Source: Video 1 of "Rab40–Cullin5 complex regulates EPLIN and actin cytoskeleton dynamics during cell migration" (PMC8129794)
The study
The authors work with MDA-MB-231, a human triple-negative breast cancer cell line. They ask whether Rab40b, a small GTPase carrying a SOCS box, works with the ubiquitin ligase scaffold Cullin5, and whether this matters for cell migration and the actin cytoskeleton. They compare parental cells with cells expressing a Rab40b mutant (4A) altered in its SOCS box.

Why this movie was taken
It is the control for tracking individual cells; a companion movie shows the mutant-expressing cells. The cells here are parental MDA-MB-231, plated on collagen-coated glass-bottom dishes, serum starved overnight, then placed in full growth medium. SiR-actin (yellow) labels the actin cytoskeleton and DAPI (blue) labels nuclei. Single panel, confocal live imaging, one frame every 10 min for 10 h (60 frames). Scale bar 20 µm. No clock is printed.

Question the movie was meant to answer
How do individual control cells move over several hours, in speed, path and direction, and what do their shape and actin look like as they do so?

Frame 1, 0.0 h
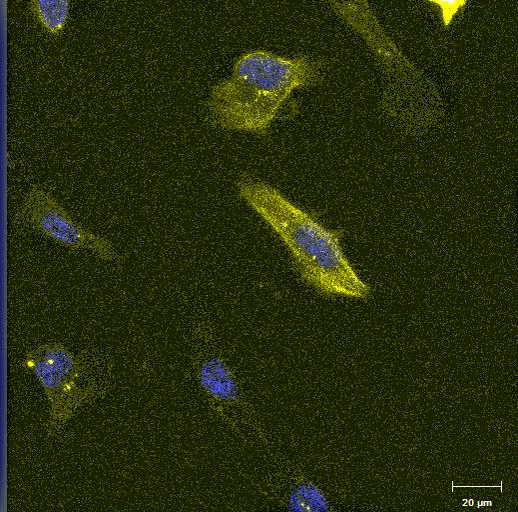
These MDA-MB-231 cells are mesenchymal-like and crawl singly, and here they sit on collagen mostly without contacts, so each must set its own direction. In such cells, Rac- and Arp2/3-driven actin polymerisation typically pushes out a lamellipodium, integrins grip the collagen, and RhoA-driven myosin contraction pulls the nucleus and rear forward. Serum return after starvation should stimulate this cycle. Rab40b with Cullin5 may tune it by ubiquitylating actin or adhesion regulators; these parental cells, with that machinery intact, set the baseline for speed, path and shape.

The cells already differ in shape. One is a spindle roughly 70 µm long, with its nucleus nearer one tapered end and a broader, blunt actin-rich arm at the other. Its neighbour is compact, with the nucleus pressed against one margin and a wide sheet spread on the opposite side, an arrangement that suggests a front and rear. Actin label is concentrated along its straight side edge, probably cortical bundles under tension, while thick stress fibres are not resolved. Bright puncta beside several nuclei could be actin-coated vesicles or accumulated probe. Label varies greatly between cells, probably partly from SiR-actin uptake or focal height, so dim cells need not lack actin. Polarity is only inferred here; movement must confirm it.

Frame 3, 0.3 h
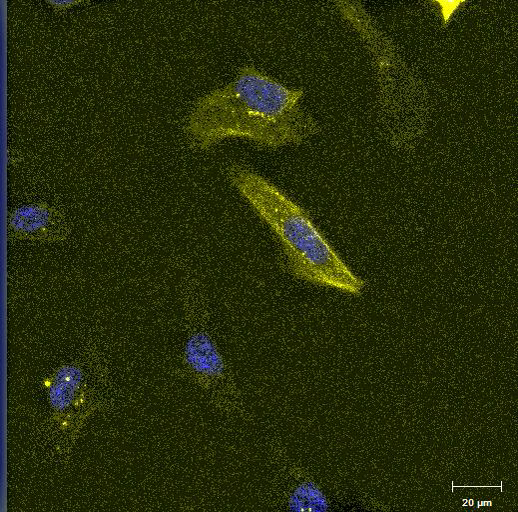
The cells' polarity is now confirmed by movement: in most of them the nucleus has followed the end guessed to be the front, each along its own heading, while the cell at the lower margin barely moves, which argues against stage drift. The spindle advances about 5 µm with its blunt arm leading and its tapered tail following at similar length, so protrusion and rear release are roughly balanced.

The compact cell carries its nucleus about 9 µm toward its sheet, which widens into two lobes. One spreads past the formerly straight side edge, and actin now marks the concave margin between them, probably a contractile arc anchored at both lobes.

The dim cell at the left margin first loses its long tail, then its nucleus moves faster, about 13 µm in all. Rear adhesions probably let go, freeing the body to be pulled forward. In the cell below it, the puncta travel with the nucleus, so they are cell-associated, though vesicles and accumulated probe remain indistinguishable.

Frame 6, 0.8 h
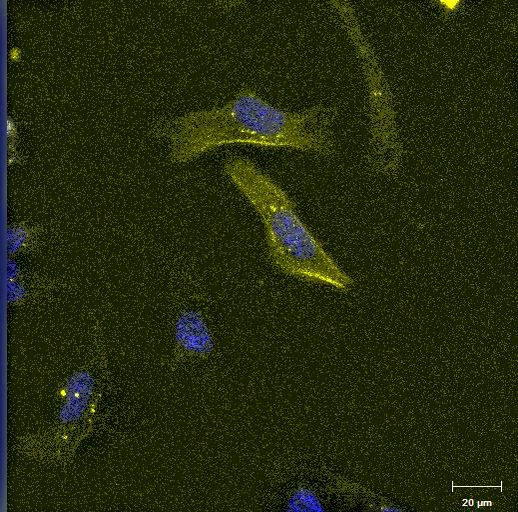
The compact cell is losing its single front. Its two lobes extend in opposite directions, stretching it from about 55 to 75 µm, while the nucleus keeps moving about 9 µm toward the nearly stationary margin between them. Actin along that margin sharpens into a continuous curved bundle, supporting the contractile-arc reading: the lobes probably grip collagen while tension holds back protrusion between them. Its polarity is therefore less settled than I said.

The spindle shows its steps uncoupled. Its blunt tip advances about 4 µm, then stalls near the compact cell's arc; its tail holds until the last 10 minutes, then slips forward about 4 µm. Adhesion release under myosin tension is likely. Proximity may have slowed the tip, but no contact is resolved.

The dim central cell retracts its tail and carries its nucleus about 10 µm, near 20 µm/h. The lower-left cell instead spreads a sheet away from its nucleus's travel, so protrusion alone does not predict heading.

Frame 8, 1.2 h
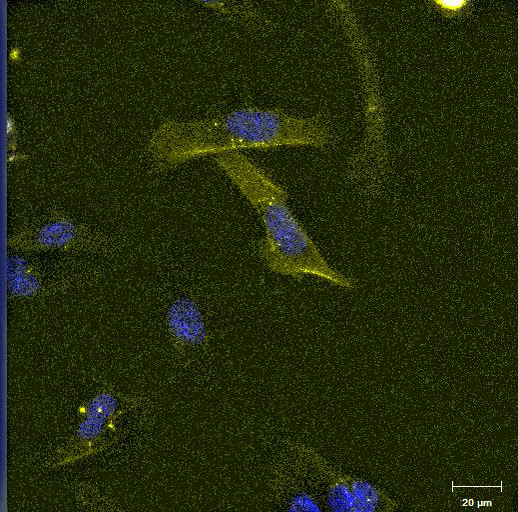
The spindle and the compact cell now meet, with no recoil visible. The spindle resumes advancing, its blunt tip moving about 6 µm to abut the compact cell's arc, while its tail end stays put and draws thinner, so rear release again lags protrusion. No overlap is resolved, and junctions cannot be judged.

The compact cell turns into a bar moving broadside: its back margin withdraws about 6 µm, its nucleus advances about 5 µm toward the arc, and the arc straightens as its middle creeps forward. Tension redistributing between the two gripping ends probably straightens it; pushing by the spindle would tend to indent it instead.

The lower-left cell travels about 11 µm, near 33 µm/h, while its side sheet collapses to a strip with an actin bundle. That sheet was therefore a transient protrusion, and only faint actin spreads ahead. Its nucleus is pinched, from deformation or inherent lobing.

The dim cell at the left margin turns back. Its nucleus had stayed partly in view there, so this is almost certainly the same cell; beside the lobed nucleus of a neighbour it reverses, moving about 9 µm inward in the last 10 minutes with a sheet now leading. Contact could have reversed it, but none is resolved. The dim central cell covers only 5 µm in 20 minutes. At the lower margin a second, larger cell with a notched nucleus enters behind a broad sheet, beside the nearly still cell seen from the start.

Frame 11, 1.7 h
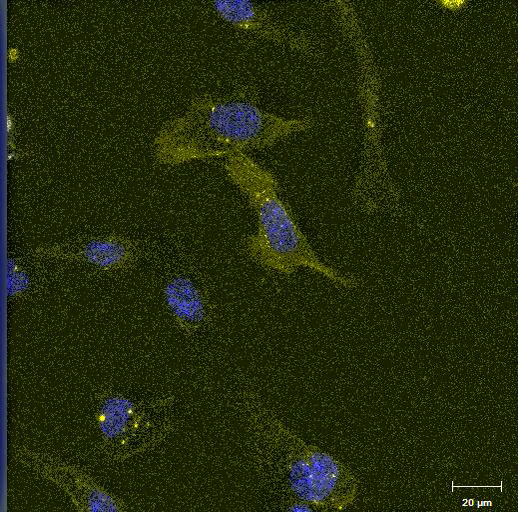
The compact cell abandons its broadside advance and reorganises. Its right arm shrinks to a taper, its nucleus shifts about 7 µm toward the opposite lobe, and faint actin spreads behind the former back margin. The arc disappears first along the retracting half, as expected if its anchorage fails there. The spindle's bundle fades too, so focus or bleaching may contribute. Contact with the spindle may have triggered this, but timing alone cannot show it.

The spindle largely stalls: its nucleus advances only about 3 µm while its tail stays anchored and thins.

The lower-left cell's run ends as a protrusion from a cell coming in at the bottom margin reaches the tip of its trailing actin strip. In the last 10 minutes the strip vanishes and the pinched nucleus becomes compact, while actin fans out on the opposite side. Contact may have provoked the release, though the rear may simply have let go. The compaction favours reversible deformation over inherent lobing, though rotation remains possible.

The cell that turned back at the left margin runs steadily for about 20 µm, near 40 µm/h, trailing a thin tail. The large notched cell covers about 18 µm behind its broad, faint sheet, with the notch facing that sheet. The original lower-margin cell beside it hardly moves and is now almost out of view, so fast and slow controls sit side by side.

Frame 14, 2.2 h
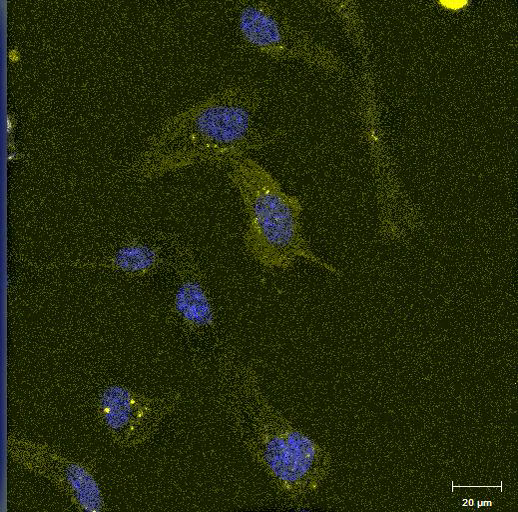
The spindle finally releases its rear. Its tapered tail shortens by about 7 µm while its nucleus advances only about 3 µm, so its body broadens around the nucleus. Adhesion loss under stored tension would explain this, although myosin activity is not shown. Its tip makes little progress against the compact cell.

The compact cell resolves into one probable front. Its right arm disappears, its nucleus shifts another 5 µm toward the left lobe, and that lobe extends roughly 8 µm. The last arc fades too. Protrusion and nuclear movement now agree, consistent with contact-associated repolarisation but not proof of it.

The notched cell sustains its run, about 12 µm in 30 minutes, with its faint sheet reaching well ahead. The notch stays on the sheet-facing side, perhaps from cytoskeletal force or inherent shape. The cell from the left slows from about 40 to 25 µm/h but keeps its heading and long tail, whereas the dim central cell moves only 4 µm.

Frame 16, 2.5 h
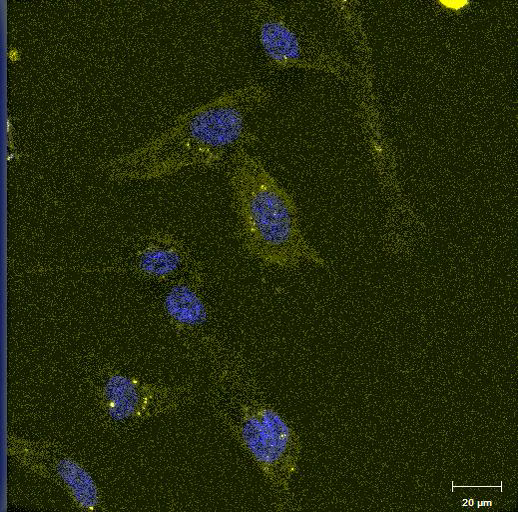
The compact cell strengthens its new front and becomes a spindle. Its left lobe lengthens by roughly 10-12 µm, mostly in the first 10 minutes, while its nucleus follows only about 3 µm. Its opposite end then draws out, and actin lines its straightened back edge, probably under tension. Protrusion again outpaces body transport. The neighbouring spindle retracts its tail another 6 µm or so with little nuclear advance, so release alone does not restore travel.

The notched cell accelerates to nearly 40 µm/h behind its faint sheet and now trails a tapered rear. Its nuclear notch persists facing the front, favouring a stable indentation, perhaps around the centrosome, over transient squeezing.

The cell from the left slows from about 39 to 24 µm/h as its nucleus comes within 20 µm of the dim central cell's; contact inhibition is possible, but no contact is resolved. The top cell instead speeds up, its nucleus moving about 7 µm in the last 10 minutes toward its actin-edged arm, whose tip now abuts the long process at right.

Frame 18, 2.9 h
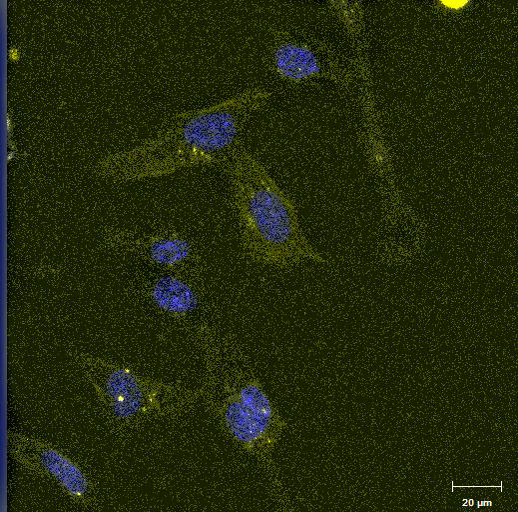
The neighbours now diverge: some cells run while others stay parked, so speed and heading seem set mostly cell by cell. The cell from the left turns rather than stopping. Its nucleus moves about 6 µm obliquely away from its former path, while the dim central nucleus moves about 6 µm across its front. They end about 18 µm apart, slipping past rather than jamming. Contact-guided steering is possible, but their edges are too faint to resolve. The long tail also becomes hard to trace, so it has probably been withdrawn.

The notched cell runs on at about 33 µm/h, its notch still facing forward, as expected if centrosome and front share an axis. The top cell carries its nucleus about 10 µm along its arm, which touches the long process and then shortens, so the body is closing on the place its front had reached.

The formerly compact cell extends its front about 5 µm while its nucleus follows about 3 µm and its rear stays stretched. The original spindle is stationary, supporting the view that its tail release relieved tension without restarting travel. The puncta-rich cell puts out a faint new protrusion, but its nucleus moves only about 2 µm.

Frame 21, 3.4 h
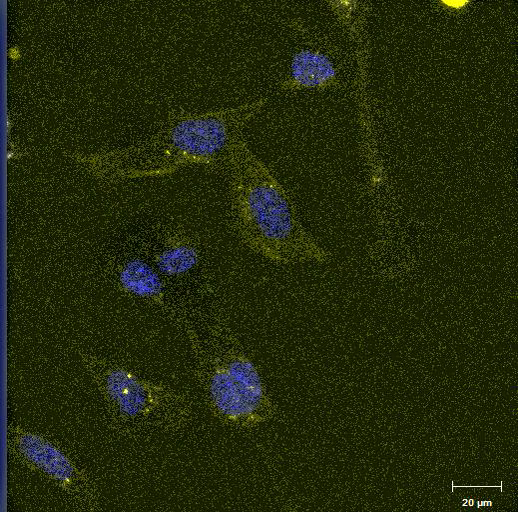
The crowded pair confirms that these cells slip past each other rather than jam. The dim central cell carries its nucleus about 15 µm, in steps of roughly 4, 5 and 6.5 µm, while the cell from the left continues about 5 µm the other way. Their nuclei close to about 14 µm, then separate. The central cell was previously slow, so this is a switch from pause to run. The notched cell's sheet nearly reaches it from behind, so contact-induced escape is possible, but touching is unresolved.

The notched cell slows to about 23 µm/h. Its trailing taper disappears and puncta collect behind the nucleus, whose notch still faces the sheet, so polarity outlasts peak speed.

The formerly compact cell extends its narrowing front about 10 µm, and its nucleus follows 5 µm. Actin sharpens along one edge of that front, probably a tensile bundle bracing it. The original spindle and the puncta-rich cell stay parked.

Along the long process at right, a punctum moves outward about 9 µm, through slow transport or sliding of the process itself.

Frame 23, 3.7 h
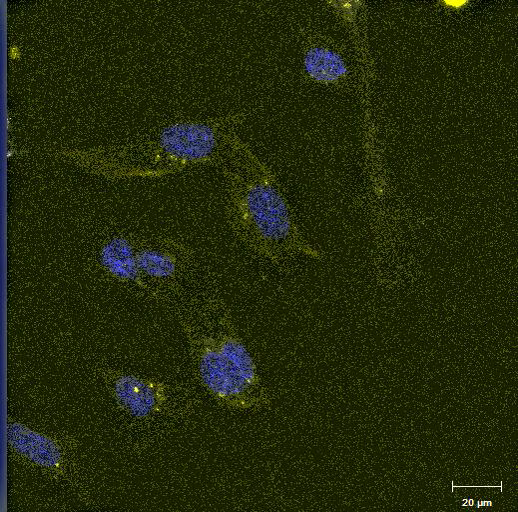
The crowded pair changes from slipping past each other to travelling together. The leading nucleus moves about 12 µm, and the other turns back to follow by about 9 µm, their centres staying 14-16 µm apart. My slip-past reading was therefore too final. Weak adhesion or shared steering could couple them, but no junction is resolved. The notched cell follows at a steady 27 µm/h, its notch still facing its sheet and the pair.

The formerly compact cell now moves as a whole. Its front gains about 6 µm, its nucleus about 5 µm, and its stretched rear shortens roughly 10 µm, mostly in the last 10 minutes. Rear adhesions probably gave way, while the actin bundle persists along its front edge.

The original spindle's nucleus stays parked, yet its trailing sheet narrows to a thin taper, perhaps a retraction fibre. Tail remodelling still does not mean travel. The puncta-rich cell shifts about 4 µm toward its puncta and new protrusion. In the long process, the punctum moves outward another 4 µm, with transport and sliding still unresolved.

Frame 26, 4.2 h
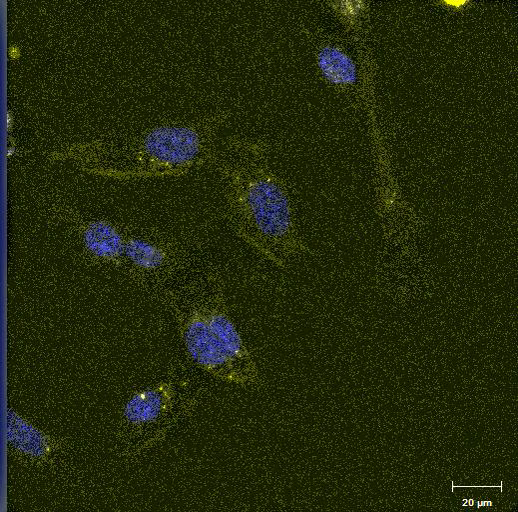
The cells keep moving on separate courses, but the pair's shared run loosens. The leading nucleus travels about 10 µm and the follower about 6 µm, so their spacing grows by 2-3 µm. They still share a heading, but firm coupling now looks less likely. Behind them, the notched cell holds about 26 µm/h, with its notch still facing forward and puncta in a tapering rear, so its polarity is persistent.

The formerly compact cell moves its nucleus another 6 µm past an actin bundle that stays almost in place, suggesting that the bundle is anchored to collagen. The original spindle remains parked while its tail taper broadens into a faint, actin-edged end, so it is still remodelling its edge.

The puncta-rich cell keeps drifting the way its last small shift went, but its course bends: its nucleus rounds and moves about 6 µm, carrying the puncta along.

The top cell reaches the long process. Its nucleus moves about 5 µm, turns its long axis nearly parallel to the process and comes to rest against it, perhaps because the other cell's body blocks its way.

In the long process, the punctum moves outward about 6 µm as the neck and broad distal end advance similarly. This favours movement of the process itself over transport along it.

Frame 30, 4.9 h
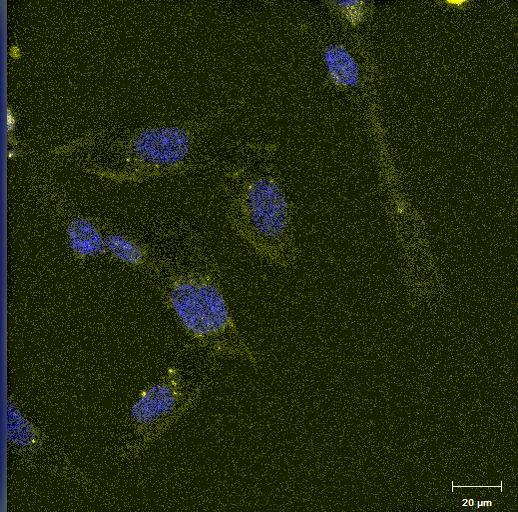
The leading pair stays together but slows, so the earlier impression of loosening was premature. Their nuclei move about 7 and 8 µm in 40 minutes, near 12 µm/h, and end roughly 17 µm apart. The notched cell behind holds about 21 µm/h. Its rear collapses to a thin actin-edged tail, probably as adhesions release, while its nuclear notch becomes shallow. That weakens my stable-indentation reading and favours a deformation that can relax, though rotation could also hide it.

The puncta-rich cell remodels more than it travels. Its nucleus shifts about 4 µm and elongates parallel to an actin bundle that sharpens along one margin, then shortens, probably a tensile edge. One bright punctum stays put as the nucleus slides from beneath it, while others spread away, so the puncta do not simply ride with the nucleus.

The formerly compact cell's nucleus advances about 4 µm toward a stalled front. The parked spindle loses its straight rear edge and rounds up there. In the long process, punctum, neck and distal end again shift together, supporting movement of the process itself.

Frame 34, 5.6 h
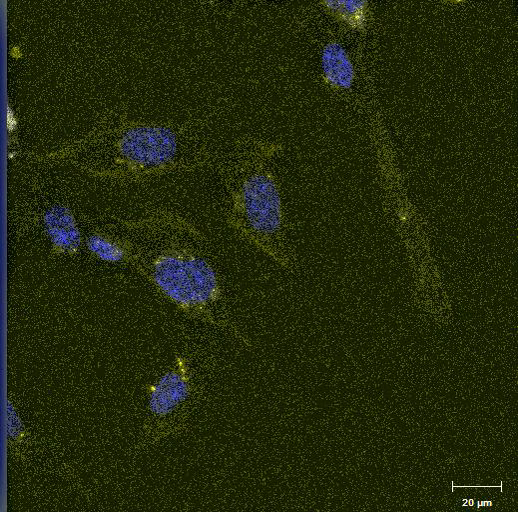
The notched cell now shows clear front-rear polarity. A broad, faint sheet with a curved actin edge becomes distinct ahead of its nucleus, which follows about 13 µm, near 19 µm/h. Its notch deepens again facing that sheet, so I discounted a persistent indentation too readily at 4.9 h; rotation or reversible deformation may still vary its depth.

The leading pair keeps its heading, moving about 10 and 8 µm, but its spacing widens from 17 to 19 µm. Shared direction with drifting spacing fits loose guidance better than firm adhesion.

The puncta-rich cell starts to travel: its nucleus shifts about 7 µm and steepens its long axis, the puncta largely move along, and the marginal actin bundle fades.

The formerly compact cell moves its nucleus 5 µm as its front extends again by a few µm. The parked spindle shifts only about 3 µm but re-forms a straight, actin-lined edge and pointed tail, probably under renewed tension. The long process still advances, while its fan-shaped end narrows, suggesting that elongation now outpaces lateral spreading.

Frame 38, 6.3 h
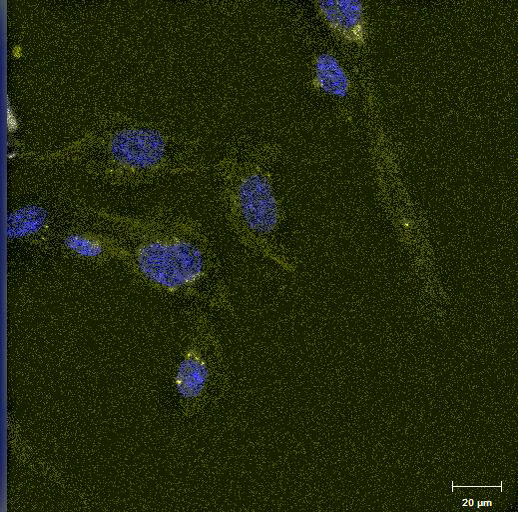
The pair is separating because the leader speeds up. Its nucleus travels about 15 µm in 40 minutes, near 22 µm/h, against 9 µm for the follower, widening their spacing from 19 to 25 µm. They share a heading without firm adhesion. As the leader runs, its nucleus rounds, then lengthens along its path, probably through cytoskeletal realignment. The notched cell slows to about 13 µm/h, with its notch still facing its sheet.

The puncta-rich cell now runs, carrying its nucleus about 11 µm behind faint actin spreading toward the notched cell. Its trailing taper withdraws by the end, as rear release would produce. Most puncta lie ahead of its nucleus, whereas the notched cell's largest cluster trails, so they do not mark one pole consistently.

The formerly compact cell creeps 4 µm. The spindle stays parked as its tail bundle sharpens. In the long process, the punctum advances about 3 µm but the faint distal end does not, weakening my whole-process movement reading; transport is possible again.

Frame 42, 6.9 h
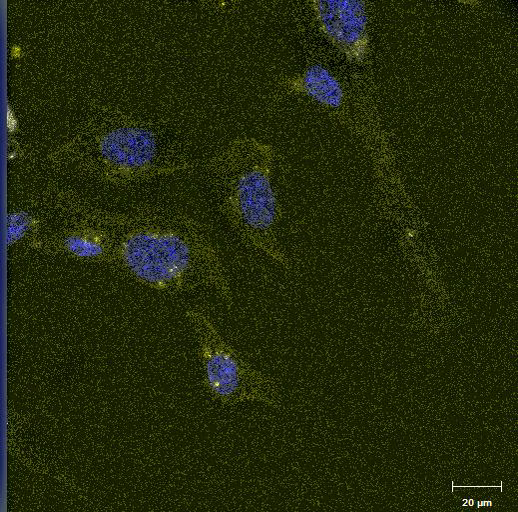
The puncta-rich cell turns away from the notched cell and repolarises. Its nucleus travels about 13 µm at a steady 19 µm/h while actin spreads toward its new heading, and the actin facing the notched cell narrows into a tapered tail. I took that side for a front at 6.3 h; it now acts as a rear. Contact-induced repulsion could explain the switch, but touching is unresolved. Most puncta now trail, carried with the nucleus rather than relocating to the new front.

The notched cell slows to about 10 µm/h as its notch flattens, again favouring a deformation that relaxes. The pair has uncoupled: the leader is leaving view while the follower's nucleus stalls.

The small cell that had rested against the long process also repolarises. It puts out an actin arm on its opposite side and carries its nucleus about 5 µm that way, back across its earlier approach. Repulsion by the process is possible, but the long rest beside it argues against a simple recoil.

The parked spindle shows a clearer sheet opposite its fading tail bundle, with only about 2 µm of nuclear movement. The formerly compact cell creeps 4 µm. In the long process, the punctum advances about 4 µm and the distal end extends too, reviving whole-process movement without excluding transport.

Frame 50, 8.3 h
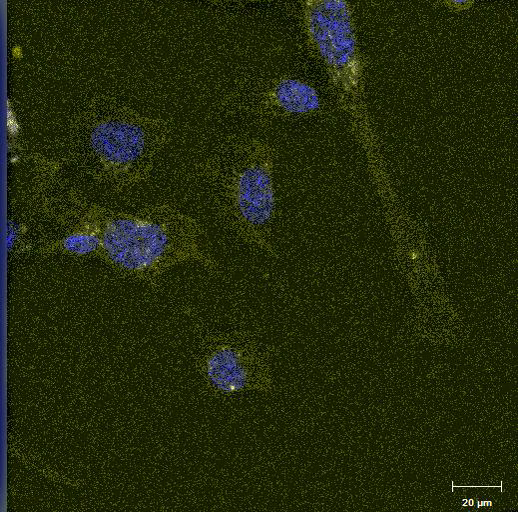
Most cells have now slowed, so the earlier runs were episodes rather than a fixed speed. The puncta-rich cell ends its run: its nucleus shifts only about 2 µm in 1.4 h. Its tail persists until near the end, then becomes undetectable as its front contracts into a small sheet. Rear release probably relaxed the cell without restarting travel, though dim SiR-actin could hide a thin remnant.

The notched cell moves about 10 µm, near 7 µm/h, withdrawing its trailing sheet as it closes on the stalled follower. Their nuclei end only 1-3 µm apart. Crowding may hold it back, but the runaway leader also halts, a sliver of its nucleus staying at the margin, so shared decline or light stress remains possible.

The formerly compact cell loses its rear actin bundle and rounds up, creeping about 5 µm. The spindle stays parked. The small cell instead keeps retreating from the long process, about 11 µm behind a lengthening actin arm.

The long process now appears continuous with the top-edge cell, whose nucleus and the punctum both advance about 8 µm along it, favouring whole-cell advance over transport.

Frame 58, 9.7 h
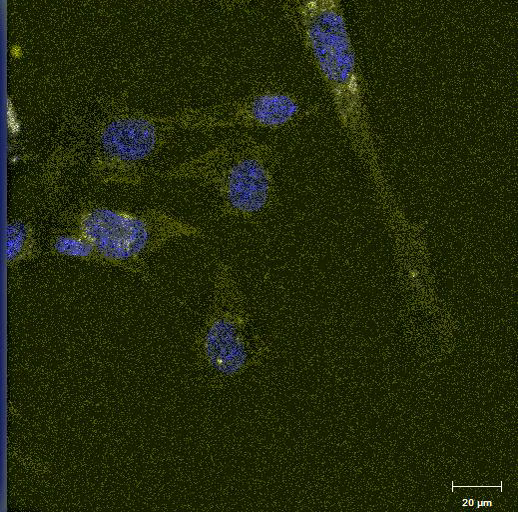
The cells repolarise and creep again, so the slowdown at 8.3 h was partly a pause, though speeds stay well below the early runs and a shared decline or light stress remains possible. The puncta-rich cell waits until about 8.8 h, extends a narrow protrusion toward the spindle, then moves its nucleus about 9 µm behind it, near 10 µm/h. Its bright punctum still trails.

The parked spindle loses its last tail and spreads a pointed sheet on the opposite side; its nucleus shifts about 5 µm that way and rounds, probably as tension eases. The small cell travels about 10 µm behind an arm reaching the formerly compact cell, whose nucleus reverses by about 4 µm toward it. Mutual attraction is only a guess.

The notched cell's nucleus comes against the follower's within about 10 minutes and then keeps going, sliding another 7 µm alongside it while the follower shifts only 3 µm. Crowding therefore slows it but does not stop it. Its trailing sheet narrows to a taper. The former leader, almost out of view at 8.3 h, edges back in at the left margin, so it has ended its run and turned.

Nucleus, punctum and faint distal end of the long cell advance similarly, about 6-7 µm, further supporting whole-cell movement.

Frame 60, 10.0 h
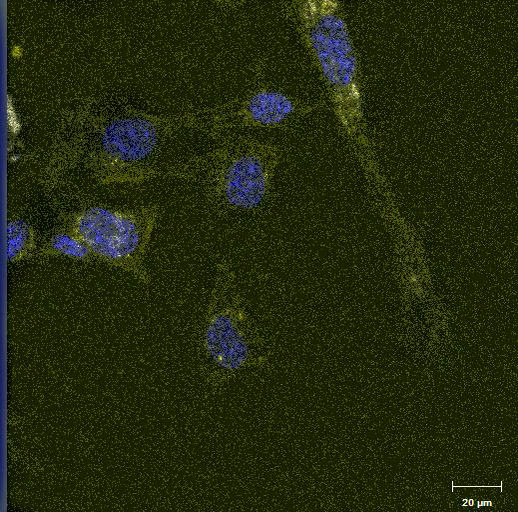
The notched cell releases its rear while its nucleus barely moves. Its trailing taper shortens by roughly 10 µm and then 8 µm in successive frames, leaving a concave, actin-lined edge between two corners, which probably still grip the collagen under tension. Its nucleus shifts only about 2 µm, still against the follower's, so tail release again fails to restart travel; crowding could be limiting it.

The other cells creep. The puncta-rich cell, the small cell and the spindle each move their nuclei about 2 µm, near 5-6 µm/h, while the formerly compact cell stays put. The spindle's pointed sheet and the small cell's arm become diffuse, so the suggested mutual attraction gains no support. The long cell's nucleus and punctum advance together by about 2 µm, consistent with whole-cell movement.

Over 10 h, these controls alternate runs of up to about 40 µm/h with pauses, turns and repolarisation, and protrusion, nuclear movement and rear release are often out of step. The late slowdown could reflect fading serum stimulation, crowding or light stress.

